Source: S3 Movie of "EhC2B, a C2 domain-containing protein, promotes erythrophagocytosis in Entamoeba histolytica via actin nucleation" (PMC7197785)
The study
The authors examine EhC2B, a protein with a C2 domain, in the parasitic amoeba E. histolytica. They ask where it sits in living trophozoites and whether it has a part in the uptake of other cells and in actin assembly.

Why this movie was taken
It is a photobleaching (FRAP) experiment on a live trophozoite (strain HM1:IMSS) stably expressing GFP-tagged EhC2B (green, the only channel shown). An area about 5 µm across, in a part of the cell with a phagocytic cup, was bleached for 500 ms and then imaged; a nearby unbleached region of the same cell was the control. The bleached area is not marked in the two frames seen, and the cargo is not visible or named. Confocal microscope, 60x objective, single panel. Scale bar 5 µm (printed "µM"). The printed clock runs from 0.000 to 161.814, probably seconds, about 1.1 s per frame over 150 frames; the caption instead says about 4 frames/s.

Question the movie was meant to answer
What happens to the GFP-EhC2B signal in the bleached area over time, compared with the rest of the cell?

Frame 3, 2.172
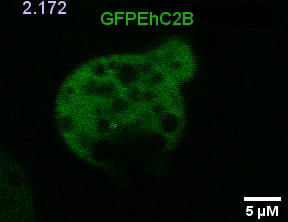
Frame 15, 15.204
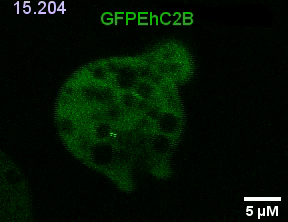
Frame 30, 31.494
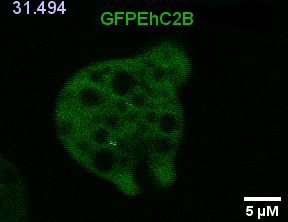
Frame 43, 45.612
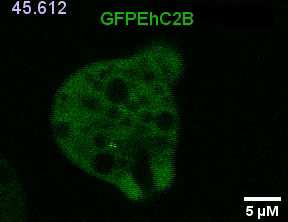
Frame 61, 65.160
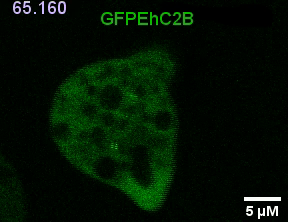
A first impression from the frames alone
The supposedly cytosolic EhC2B refills its own cytoplasm very slowly, so the bulk pool may not be freely diffusing. The frames show the whole dark zone, including the non-enriched cytoplasm at the cup base, staying visibly dim for tens of seconds. The arms and base regain similar fractions of their loss, and the arms' half-recovery is about 17 s. From established work, a freely diffusing GFP-sized protein would cross 5-10 µm of cytoplasm in roughly a second or a few. A simple spot estimate with a 2.5-5 µm radius and this half-time gives an apparent diffusion coefficient of only about 0.1-0.4 µm²/s, well below free GFP. If arms and base recover in parallel, transport through the cytoplasm, rather than unbinding at the cup, may set the pace. EhC2B could be loosely held throughout the cytoplasm on vesicles, actin mesh or in large complexes, or the amoeba's cup-side cytoplasm could be gel-like. There is also a tension: a roughly 10 µm dark zone after a 500 ms pulse would need fast exchange, if it is not scattered light. That would suggest a fast and a slow pool. Geometry (narrow arms), depletion of the donor pool and an unlabelled body at the base all slow apparent recovery, so this is a lead and not a measurement.

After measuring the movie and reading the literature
Amoeba protein slowly refills its own cytoplasm
In both bleached amoebae filmed, tagged EhC2B took many frames (tens of seconds by the one printed clock) to spread back through ordinary cytoplasm, but without a free-GFP control and with a doubtful time scale, the movies cannot say whether this is unusually slow or why.

EhC2B is described as lying under the membrane and throughout the cytosol, gathering at phagocytic cups. This movie bleaches a cup and watches it refill. The first reader noticed that ordinary cytoplasm at the cup base also stays dark for tens of seconds. That is correct for this cell, and the second FRAP movie shows similar slow refilling: two of two FRAP cells available.

What cannot be settled comes first. There is no free-GFP or mutant FRAP, so "slower than free protein in this amoeba" is untested. The test between transport and binding did not favour transport clearly. In S3, uniform exchange fits better when all regions are used and in the early windows; diffusion wins only over the longer window after removing the base, which an invagination crosses. In S5 diffusion wins, but almost wholly because of one bleached bleb behind a neck.

What is seen: the bleach removed about 35% of the in-plane signal, and the total then stayed flat while a neighbour did not fade. Far cytoplasm fell from 64 to 49 over about 30 s on the clock while the arms rose from 7 to about 50. Unbleached protein therefore redistributes across the amoeba. Arms rise almost linearly at first and the donor edge recovers first, but base does not lead the arms.

The reader's diffusion estimate is too low. Starting from the real post-bleach image and outline, diffusion-only fits to S3 give about 1-2 um2/s; 0.2-0.4 is too slow for the arms and a free-GFP-like 25 far too fast. The wide dark zone is no puzzle, since Fig 3K draws a circle about 10-12 um across, not 5.

Calibration limits this further. Methods state about 4 frames/s; the clock and Fig 3K say 1.086 s. The published mean curve, half-time 4.44 s, matches this movie only at about 0.2-0.5 s per frame: either this cell is slow or a time base is wrong. Point spacing in Fig 3L favours the clock. Erythrocytes in S4 and S5 measure only about 4.2 and 2.7 um by the bars. Either error would raise D several-fold.

The paper plots recovery and calls it rapid recruitment; in the passages read it does not discuss the bulk cytoplasm. That geometry, depletion and vesicle binding can set FRAP times is known. What remains is modest: in these two cells the recovery is not cleanly a cup measurement, and loose binding of EhC2B throughout the cytoplasm is possible but unproven.

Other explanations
1. Reversible binding throughout the cytoplasm plus a fast free pool: fits S3 as well or better, fits S5 worse because of the bleb. About 0.4. Not separable here.
2. Time base wrong: Methods say about 4 frames/s; clock and Fig 3K say 1.086 s. The Fig 3L mean curve matches this movie best at 0.20-0.48 s per frame depending on normalisation (cup/control 0.34, rmse 6 points; raw circle 0.26, rmse 6; at 1.086 s rmse 31-45). D would then be several-fold higher. Or this cell is slow. The roughly 1.2 s point spacing in Fig 3L favours the clock. About 0.3.
3. Geometry, vacuoles and donor depletion with an ordinary soluble protein: in 2D, on the clock, not enough alone; necks and 3D paths not modelled. About 0.2.
4. Scale bar too short: erythrocytes read about 4.2 um in S4 and 2.7 um in S5 by the bars (by eye) against a known 7-8 um. S3 has no erythrocyte in view; the same error would raise D about three-fold or more.
5. Scattered light or reversible dark state: the drawn circle is about 10-12 um, so a wide dark zone needs no scatter; dark-state recovery would raise the in-plane total, which stayed flat. Below 0.05.
Rivals 1-4 can act together.

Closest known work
Nearest, opened: PMC12709255, FRAP in synapses; shows recovery times set by geometry, depletion and vesicle binding, and cites GFP at 15-26 um2/s but also about 2.3 in a dendritic shaft, so 1-2 is not extraordinary. What is left as new is only the case: EhC2B in Entamoeba, 2 cells. PMC7197785 (source, opened): same data, read as recruitment. PMC3158749 (opened, passages): conventional FRAP in cytoplasm underestimates diffusion unless internal structure is modelled; mammalian cells. PMC4479983, PMC5910415 (search openings only): numerical FRAP fits for arbitrary shapes. PMC6541287, PMC4192601, PMC3531509 (searched inside; no FRAP or photobleaching found): Entamoeba phagocytosis proteins. PMC2851664 (search opening only): actin in Dictyostelium waves recovers in under 10 s. My searches found no free-GFP diffusion measurement in Entamoeba; the Rab35 FRAP study cited by the source was not found.

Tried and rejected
Imaging bleaching as cause of far-pool loss: rejected (constant total and neighbour). Slower, gel-like cup side: on a coarse grid no two-zone model beat uniform D, best 0.0225 against 0.0188; not supported, not excluded. Separating binding from diffusion: tried in three windows with and without the base; the winner changes, so undecided. Automatic erythrocyte finding was noisy; sizes were read by eye. S5 rate is per frame only.

